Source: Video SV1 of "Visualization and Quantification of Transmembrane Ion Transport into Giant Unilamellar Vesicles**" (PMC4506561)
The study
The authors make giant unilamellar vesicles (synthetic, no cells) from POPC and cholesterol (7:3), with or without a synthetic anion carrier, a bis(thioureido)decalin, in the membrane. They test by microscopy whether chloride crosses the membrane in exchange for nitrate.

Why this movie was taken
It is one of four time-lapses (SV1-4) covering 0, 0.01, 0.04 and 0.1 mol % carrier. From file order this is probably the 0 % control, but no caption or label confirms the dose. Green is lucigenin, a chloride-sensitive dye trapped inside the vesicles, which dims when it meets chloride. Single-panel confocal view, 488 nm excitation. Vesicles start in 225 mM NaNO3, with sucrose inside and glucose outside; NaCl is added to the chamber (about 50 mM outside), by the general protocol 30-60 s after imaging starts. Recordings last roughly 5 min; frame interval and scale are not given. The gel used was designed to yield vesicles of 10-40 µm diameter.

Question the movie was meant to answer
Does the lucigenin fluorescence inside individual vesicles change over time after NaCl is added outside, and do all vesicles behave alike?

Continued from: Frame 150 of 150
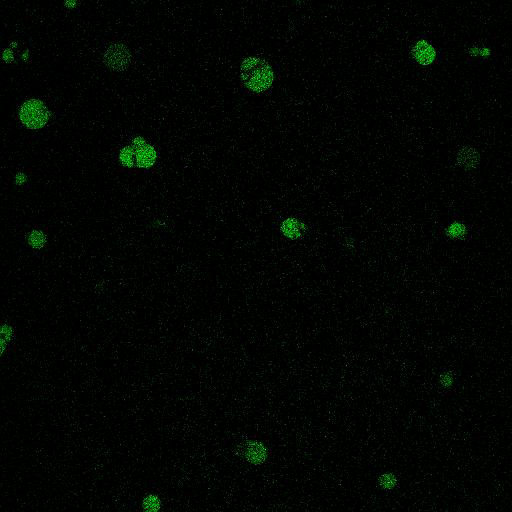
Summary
Each vesicle is a sealed POPC and cholesterol bilayer holding lucigenin in nitrate solution. Chloride quenches lucigenin if it enters; a plain bilayer should keep it out, whereas a carrier would swap it for nitrate. Times below assume about 2 s per frame.

Over the first minute, repeated jolts moved the field and shifted focus. Small vesicles faded and recovered within a frame or two, too fast for chloride entry and exit. From about frame 27 (54 s), most vesicles lost water: they narrowed, several by 13 to 16%, and brightened by about 40% as the dye became concentrated, small ones first and the large left one by about 110 s. Vesicles that shrank less brightened less. This probably marks salt arrival. Two large round vesicles also shrank but dimmed, to a little under half their starting signal. The one near the upper double fell mainly from about 110 to 180 s, then levelled off; the right-hand one declined steadily to the end. The lower vesicle with the dim partner brightened, then lost about a third. Dye-poor pockets appeared or sharpened in several vesicles, without visible fusion or bursting.

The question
Yes, fluorescence changes, and no, the vesicles do not all behave alike. Most brighten after the presumed salt arrival and stay bright to frame 150, which reports water loss and no detectable chloride entry. Two dim strongly and a third slowly, each at its own pace. Bright neighbours argue against general bleaching. In the companion recordings (doses also unlabelled), vesicles narrow in the same way and then nearly all dim, in two of them mostly to about a tenth of the start. The pattern here therefore fits a carrier-free membrane with occasional defects. The movie does not show the addition itself, cannot separate quenching from dye leakage, and cannot confirm the dose. Frames 4 to 27 are unreliable for small vesicles because focus jumps.

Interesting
1. The failures are gradual and incomplete. The levelled vesicle keeps over four times the fraction left in the strongly quenched companion vesicles, so chloride probably did not equilibrate; a defect that resealed, passing chloride, dye or both, fits better. I am moderately confident of a local defect, less of chloride. Co-encapsulating a chloride-insensitive dye of similar size would separate these.

2. Shrinkage acts as an internal clock for salt arrival, and concentration raises the brightness baseline, so quenching is underestimated unless corrected for volume. Confidence is fairly high, since narrowing and brightening agree across vesicles. Pockets in the trio and the notched vesicle form with the shrinkage; hypertonic stress is known to drive inward buds in POPC vesicles (PMC10859933), but nested or attached vesicles moving through focus could look similar. Z-stacks with a membrane dye and an outside tracer, comparing NaCl with equal-osmolarity NaNO3 and an iso-osmotic addition, would test it.

3. Both strongly dimmed vesicles are large, simple and round, though the large left vesicle, similar apart from its small neighbour, stays bright. Extra bilayers or folds may protect some vesicles, or larger membranes may contain more defects. With so few cases this is a guess; lamellarity and size should be scored across hundreds of vesicles.

